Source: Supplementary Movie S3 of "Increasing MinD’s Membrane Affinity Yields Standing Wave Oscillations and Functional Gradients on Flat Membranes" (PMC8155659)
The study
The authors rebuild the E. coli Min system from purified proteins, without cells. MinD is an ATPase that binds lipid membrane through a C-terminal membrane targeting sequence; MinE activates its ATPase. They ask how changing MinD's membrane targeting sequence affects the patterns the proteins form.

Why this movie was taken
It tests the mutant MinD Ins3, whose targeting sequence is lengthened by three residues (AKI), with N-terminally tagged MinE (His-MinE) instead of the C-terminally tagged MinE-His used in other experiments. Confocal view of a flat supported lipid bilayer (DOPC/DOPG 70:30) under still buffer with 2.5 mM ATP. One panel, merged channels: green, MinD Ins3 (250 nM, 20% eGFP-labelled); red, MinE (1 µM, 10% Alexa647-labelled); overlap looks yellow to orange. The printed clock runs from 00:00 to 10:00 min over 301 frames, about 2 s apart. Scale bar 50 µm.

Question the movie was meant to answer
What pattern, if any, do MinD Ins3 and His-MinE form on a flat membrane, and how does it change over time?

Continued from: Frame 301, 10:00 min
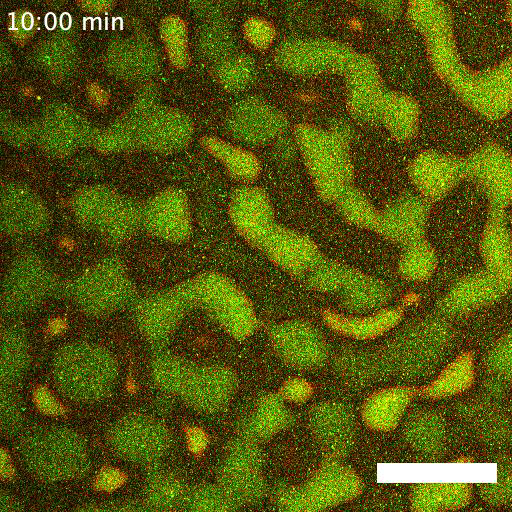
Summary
MinD Ins3 and His-MinE repeatedly load onto and leave the membrane, with neighbouring areas alternating. The pattern already existed at 00:00 and continued through 10:00 without measurable weakening. MinD first forms broad, dim domains. These brighten and gain MinE, which follows MinD by about 5 s on average, then narrow behind MinE-rich rims. Edges move at about 0.1–0.2 µm/s per side early and at least 0.3 µm/s in the last seconds, until only MinE-rich specks remain. In the known mechanism, MinE stimulates MinD's ATPase and so releases it; shrinking edges carry about twice the MinE:MinD ratio of growing edges, as removal starting at domain edges predicts. MinD loads nearby before old domains vanish but takes about 30 s to become plainly visible again at a vacated site. Residual MinE may block the first part of that wait; visible MinE clears within about 10 s, and MinD then rebuilds gradually. Rebinding from the buffer probably supplies much of this loading. Domains hold a steady share of the field, about 28%, so gains and losses balance across it.

At lower left, one site emptied seven times, at about 00:05, 01:38, 03:08, 04:41, 06:13, 07:47 and 09:20, at intervals of 91–94 s. MinD surrounded it in between as horseshoes, arches or rings. The rhythm held while outlines varied.

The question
Together, the proteins form a sustained, patchy, standing-wave-like oscillation with a period of about 92 s and a typical spacing of about 36 µm: irregular spots and bands fill and empty roughly in place, with neighbours often out of step. Timing shifts along bands can look like advance, and phase drifts gradually across the field, but no sustained travelling wave crosses it. The movie answers the pattern question clearly for this field over ten minutes. The local inversions at 00:00–00:34, 01:40–02:20 and 08:06–08:32 show alternation; 02:50, 05:30, 07:32 and 10:00 show persistence with changing outlines. It does not show how the pattern began. In the study's companion movie with MinE-His, MinD Ins3 also alternates in a standing-wave-like pattern, with a longer period of about 125 s, so the N-terminal tag is not required for it. One recording of each cannot attribute the difference in period to the tag, and this movie has no wild-type MinD with which to judge the insertion.

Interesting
1. Domain layout is remembered from cycle to cycle, more strongly on the left: one cycle apart, left-hand and right-hand patterns correlate at 0.86 and 0.80; six cycles apart, at 0.44 and 0.18. The pattern may carry its own spatial memory, or membrane defects may anchor it. Recurrence is clear; cause unknown. Bleach labelled lipid to assess bilayer mobility and defects, then wash out and restart the proteins: anchored sites should return.

2. Vacated sites stay empty while MinD loads beside them. Lingering MinE could create this refractory period, but I am only moderately confident: visible MinE is gone about when MinD starts to climb, only a tenth of MinE is labelled, and the buffer is unseen. Slow cooperative MinD build-up could explain the rest. In artificial cells, a strong MinE inhibitory effect and faster MinD release favoured standing over travelling waves (PMC9177070), so both steps matter. Measure separate channels with single-molecule TIRF, and test MinE mutants with weakened membrane binding: recovery should be faster if MinE is the block.

3. Late-loaded bridges and lobes can outlast older neighbours and join the next generation (07:32, 09:06, 10:00). Loading time may set removal time and pass phase differences between cycles. I am moderately confident, since width also matters. Track local loading, width and loss across many domains, or delay loading locally with photocontrolled nucleotide or MinE.

